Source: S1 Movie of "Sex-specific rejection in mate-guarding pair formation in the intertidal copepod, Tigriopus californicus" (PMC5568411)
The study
In this genus, adult males may clasp another individual with their first antennae and guard it before copulation. The authors place one male (the "capturer") in a well with one other animal (the "target"), film them from above for 10 min, and score the frequency of guarding attempts and duration of capture. They vary the target's sex, stage, mating status and condition (living or freeze-killed), and remove the antennae of some males.

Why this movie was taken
It is an example of an adult male with a living adult female, described in the text as virgin. Both are unstained and lab-reared from a San Diego population. One well is shown, matching the 48-well plate setup (400 µL artificial seawater on an LED light pad, about 23°C). A label that fades marks the target (adult female). Recordings were made at 30 frames per second; this clip is played at actual speed. No clock or scale bar is visible in the supplied frames.

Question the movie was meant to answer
How do an adult male and an adult female behave towards each other when they share a well?

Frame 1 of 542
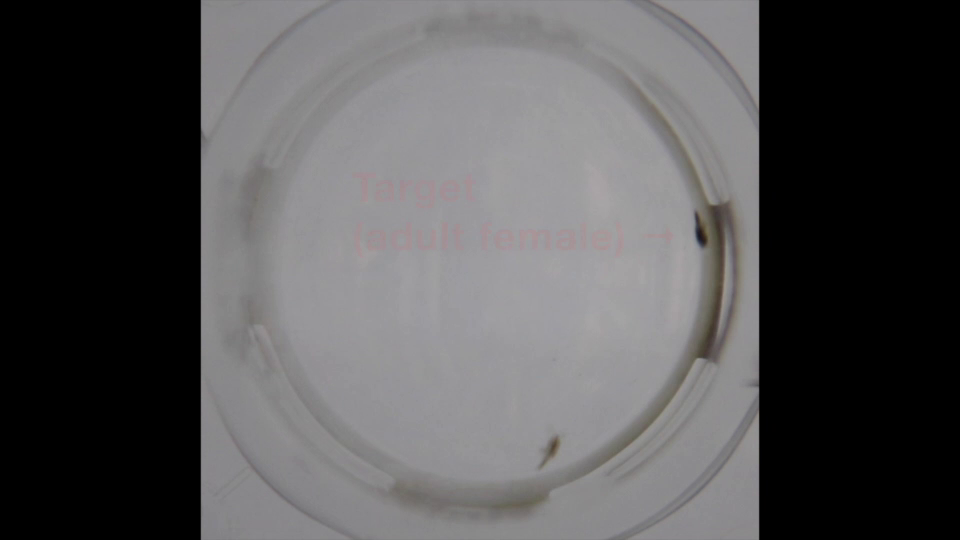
Two adult *Tigriopus californicus*, small crustaceans of splash pools high on the shore, share a well but are not in contact. The labelled female lies along the wall. The other animal, the male by elimination, is also near the wall, about seven body lengths away, with thin appendages or tail setae projecting from his body. Neither is clasped, so guarding has not begun in this frame, and one still cannot show whether either is swimming or resting.

In this genus, the male's first antennae carry sensory setae and are hinged for gripping, so one organ can both detect and hold a partner. Work on *Tigriopus* indicates that males recognise partners largely by touch, reading molecules on the body surface. Females generally mate once and store the sperm, so a virgin is valuable to a male, and holding her keeps rivals away until copulation. Males therefore often guard immature females as well.

The experiment asks what follows an encounter: whether he seizes her, how long he holds on, and whether she accepts or resists. A living female can swim away or struggle, so the outcome depends on both animals. Proximity to the wall probably reflects these animals' habit of following surfaces, and says nothing yet about attraction or avoidance.

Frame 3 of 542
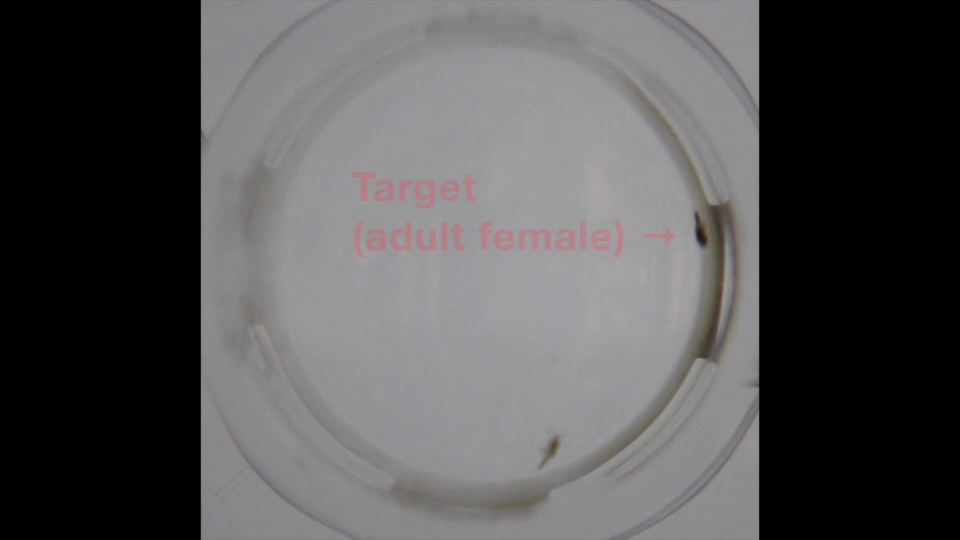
The two copepods have not yet begun to interact: the female keeps her place and posture beside the wall, and the male, several body lengths away, neither turns nor advances toward her.

This says nothing about whether they are resting, because even the fine grain of the background is the same as in the first frame, so the authors are holding a still image while the label comes up. Copepods of this kind commonly alternate swimming bursts with pauses on a surface, and either state would look like this in a held picture. Whether he has sensed her, or she is avoiding him, cannot be judged until both are seen moving.

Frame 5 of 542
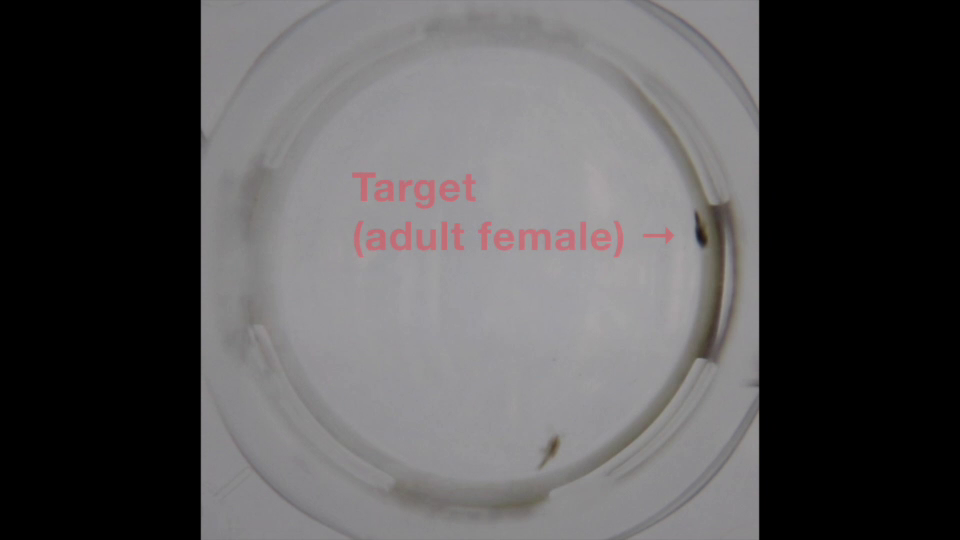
The two copepods show no new behaviour: the female stays beside the wall and the male several body lengths away, still before any encounter. The scene is still the held picture, unchanged in its background grain as well as in both animals, so the stillness cannot be counted as a pause between swimming bursts and carries no information about interest or avoidance. Limb or mouthpart beats would be equally invisible here.

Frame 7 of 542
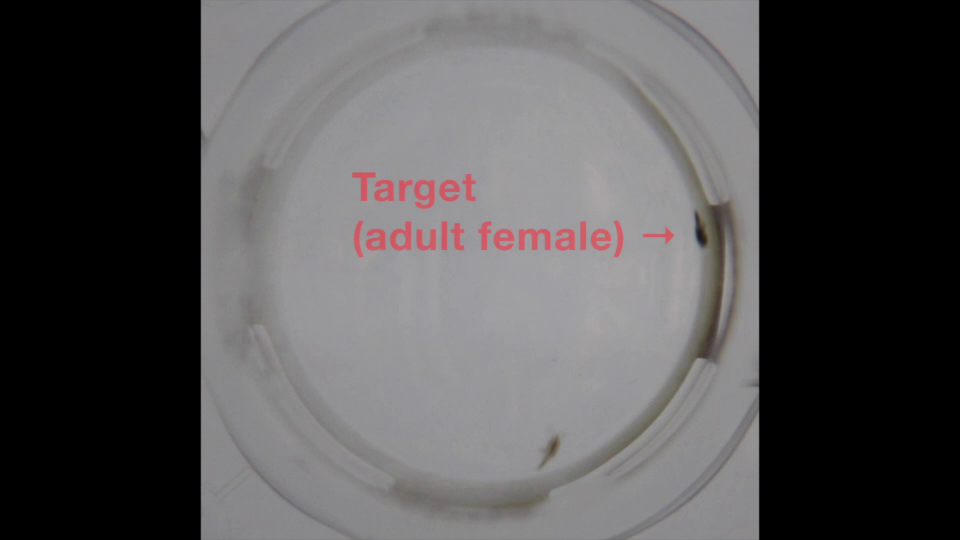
The pair still has not met: the female keeps her posture along the wall and the male, several body lengths away, holds exactly the same outline down to his thin projecting appendages or tail setae. Only the label has grown stronger, so the authors are holding one image to identify the target, and this stretch does not show whether either animal is resting. What it does establish is the starting arrangement, with both near the wall and neither clasped. His response to her, and hers to him, has yet to be tested by an encounter.

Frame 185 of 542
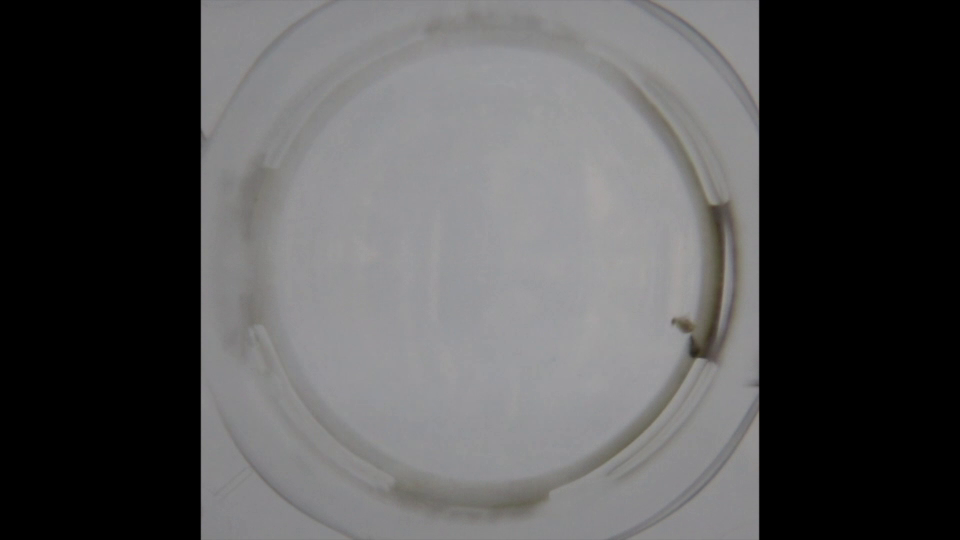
The male has crossed open water to the female and seized or begun to seize her rear end, so a guarding attempt is under way. The label that follows the female's names the paler animal as the capturer, an adult male. Once the held picture gives way to motion, at a little over 5 s, he covers about four body lengths in roughly 0.5 s in a few sharp hops, turning a little further toward her with each. She meanwhile moves about two and a half body lengths along the wall in short steps, so both close the distance, but he makes the direct approach. He touches her tail end at about 5.8 s.

His hops head for her before contact, so he may have sensed her at a distance, perhaps from the water she disturbs or from a scent; chance and her own path could also produce it. In calanoid copepods, males make directed moves toward nearby animals before contact (PMC7688315). Touch would then give him the surface cues thought to identify a partner.

Over the next 0.4 s he swings and bends about her tapering rear while she stays against the wall and moves less. A brief bump would probably separate them, so he has probably hooked her with his hinged first antennae, though these are not resolved. The swinging could come from her struggling, his efforts to improve the grip, or both.

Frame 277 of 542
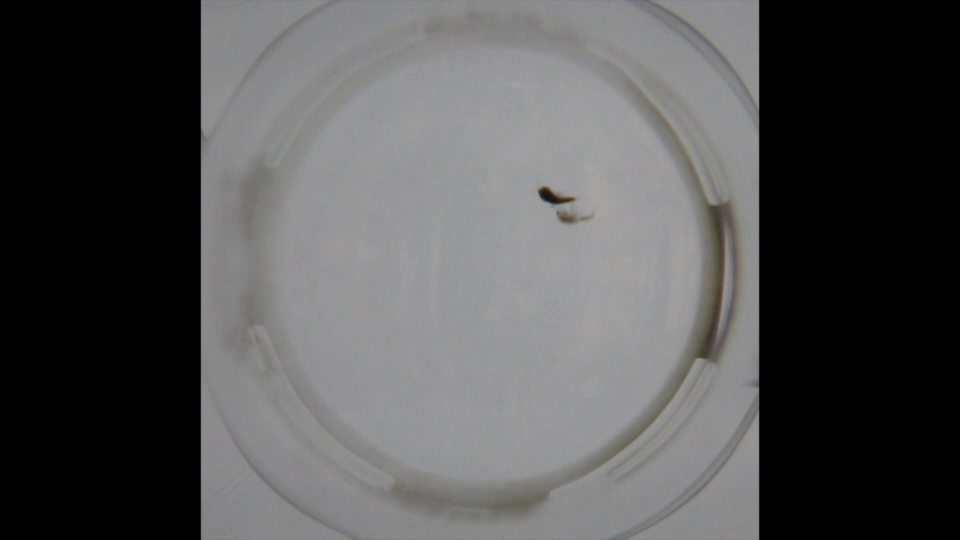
The male has worked forward along the female's body and stayed attached through her first burst into open water. For nearly 2 s after the grapple the pair hardly travels. At first his front end sits at or just beyond the tip of her tail, joined by fine strands that are probably his first antennae. Between about 7 and 7.7 s he shifts up along her until it lies beside her rear half. This is probably a crawl from a first hold on the tail to a more secure one at the hind edge of her cephalothorax, the broad front part of the body. She stays almost still for most of it, which would make the climb easier, but the movie cannot show whether she is accepting him or is restrained.

The pair then darts away at about 8 s and crosses some four to five body lengths in about half a second. She leads, and he swings out to her side but does not fall off. Passive contact would not survive such a start, so he must have a firm hold by now.

In the last 0.2 s they hover, and he straightens his bent hind body while a small gap, bridged by thin strands, opens between them. Those strands may be his antennae, or the swimming legs or setae of either animal.

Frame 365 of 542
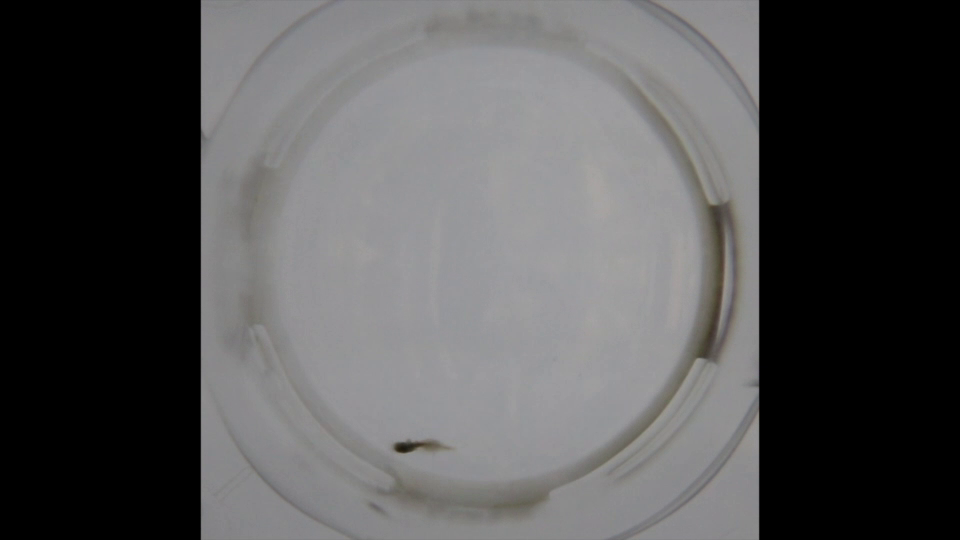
The male keeps his hold while the female carries the pair across the well in several bursts, about seven body lengths in all. After a pause of nearly a second she darts, rests, then shoots roughly three and a half body lengths in about 0.15 s. A further dart brings her head-first to the wall. They stop there for about half a second before a last dart along it. He moves with her at every start and never drops more than a small fraction of a body length away, which is strong evidence for a clasp.

He now trails in line behind her, facing the same way, his front end overlapping her tapering rear. This does not mean he has slipped back to her tail. His front end reaches about the same level on her body as before the crossing, and during it he changes from beside her to in line, back to her side at the wall, and in line again. He probably pivots on a fixed grip as drag and her turns swing him, with some of the change due to the pair rolling under the camera.

She leads each dart and probably supplies much of the thrust, although his limbs may help. In the last 0.2 s the pair holds its place, perhaps resting between bursts; copulation cannot be inferred.

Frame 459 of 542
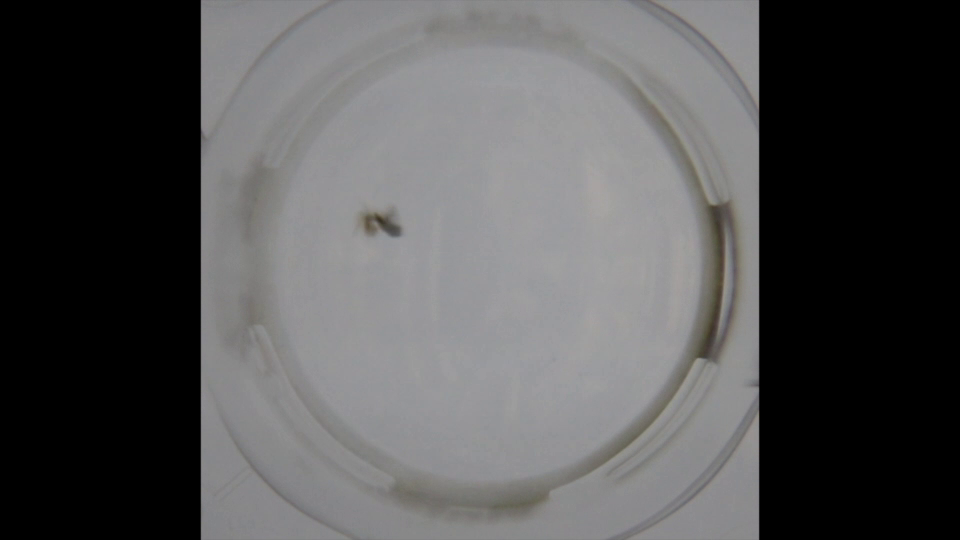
The male stays with the female through another series of swimming bursts, as she carries him about five to six body lengths around the side of the well. She moves in darts separated by pauses of a few tenths of a second, first following the wall and then leaving it. He trails at her rear, swinging from one side of her tail to the other as she turns. His front end keeps about the same distance from her head throughout, so the grip has neither advanced nor slipped.

At the end they pause for about 0.3 s and then dart a little over one body length in 0.1 s, with a sharp veer. The female leads and he moves with her, swinging across her tail. An unattached neighbour would hardly match so fast a start and turn. During the pause his front end, marked by a small reddish spot that is probably the eye, lies close to her tapering rear with a thin strand across the gap, as expected for a grip by his first antennae, though they are not clearly resolved.

She probably powers much of each burst with her swimming legs, but he may contribute. The bursts could be escape attempts or ordinary swimming under load, and nothing here shows copulation.

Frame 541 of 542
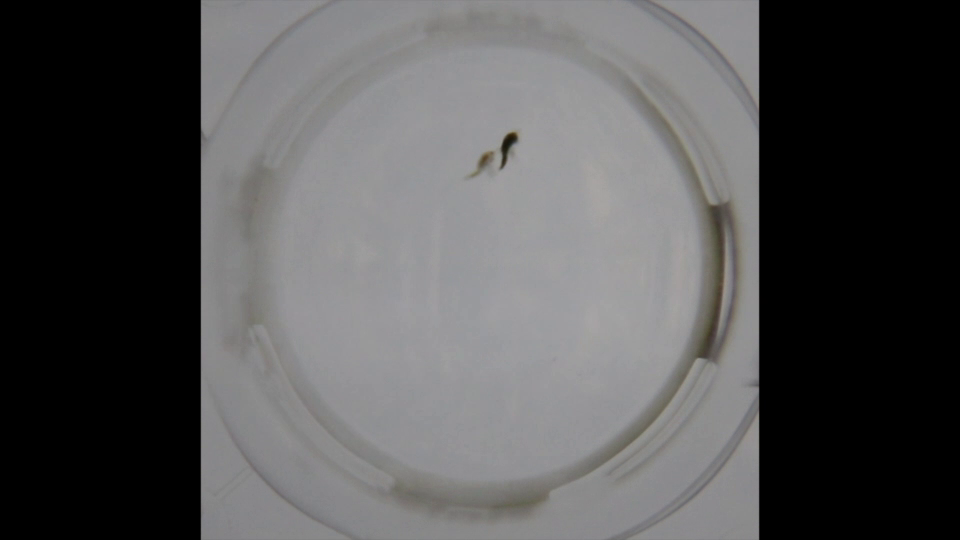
The pair is still joined as the clip closes, after many more bursts and two large changes of course. Over about 2.7 s the female swims toward the far wall, turns back on herself, and turns again. The pair travels roughly ten or more body lengths along its path but ends only three to four from where it began. In the last 0.2 s they finish one burst, halt briefly, then swing through about 40° within roughly 0.07 s and slow again. Both bodies change heading together and the male stays beside her rear with at most a narrow gap between them, as expected if his first antennae link them, although the antennae remain unresolved.

The female leads throughout. She probably powers and steers much of the motion while he is towed, but his limbs may add thrust.

Since he first touched her about 12 s earlier the two have never visibly parted, which makes sustained guarding the best explanation. Repeated bursts have not dislodged him, yet they could be resistance or ordinary swimming under load. Neither release nor copulation is visible.

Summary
A male *Tigriopus* can use his first antennae to both sense and grip a partner, so a brief touch can turn into guarding that keeps rivals away. The first 5 s are a held image that labels the female and the male, so they show no rest. When motion starts, the male hops about four body lengths toward the female in roughly 0.5 s, while she moves about two and a half body lengths along the wall. He touches her tail end at about 5.8 s and they grapple there for about half a second. For nearly 2 s the pair then stays almost in place, and he shifts from her tail tip forward to her rear half. From about 8 s she darts repeatedly around the well with pauses between. He swings from her side to directly behind her and back, with his front end at about the same level on her body. She leads and probably tows him. He is probably holding with his first antennae, which are never clearly resolved.

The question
The movie answers this for one pair: the male approaches, seizes the female by the rear, moves up to a steadier hold, and stays on for the remaining 12 s while she swims. The authors' caption to the slow-motion copy of this event describes the same sequence, ending at the dorsal hind edge of her cephalothorax. The joint bursts, one of roughly three and a half body lengths in about 0.15 s, are the strongest evidence of a firm clasp. She is fairly still while he climbs, then swims often; whether the bursts are resistance or ordinary locomotion is not shown. In the study's companion clip with a mated female, the pair curls and rolls and the male is off after about 6 s, so a hold is not guaranteed. One pair of each kind cannot give a frequency. Full guarding duration, release, copulation and the cue he used are not shown here.

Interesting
1. The male's hops turn toward the female before he touches her. He may sense her wake or scent at several body lengths, with touch used only to identify her, or the meeting may be luck helped by her path along the wall. The approach is clear; remote sensing is a guess. Tracking male headings toward living, freeze-killed and absent females, with and without antennae, would test this.

2. The male takes a tail hold first and moves forward only afterwards, while she is nearly still. The later changes between lying beside and behind her are probably pivoting on that grip and not new grips, since his front end stays at about the same level on her body. The climb is clear; what permits it is not. She may be accepting him, or may simply have paused. Comparing her movement during the climb in virgin, mated and freeze-killed females, with close-up high-speed video of the antennae, would separate these.

3. The pair still makes bursts and sharp turns while joined. If she powers them, guarding may cost her energy and speed, and the bursts may test his grip. That she leads is clear; who supplies thrust is less so. Comparing her speed and turning before, during and after capture, with limb-beat imaging of both animals, would test this.

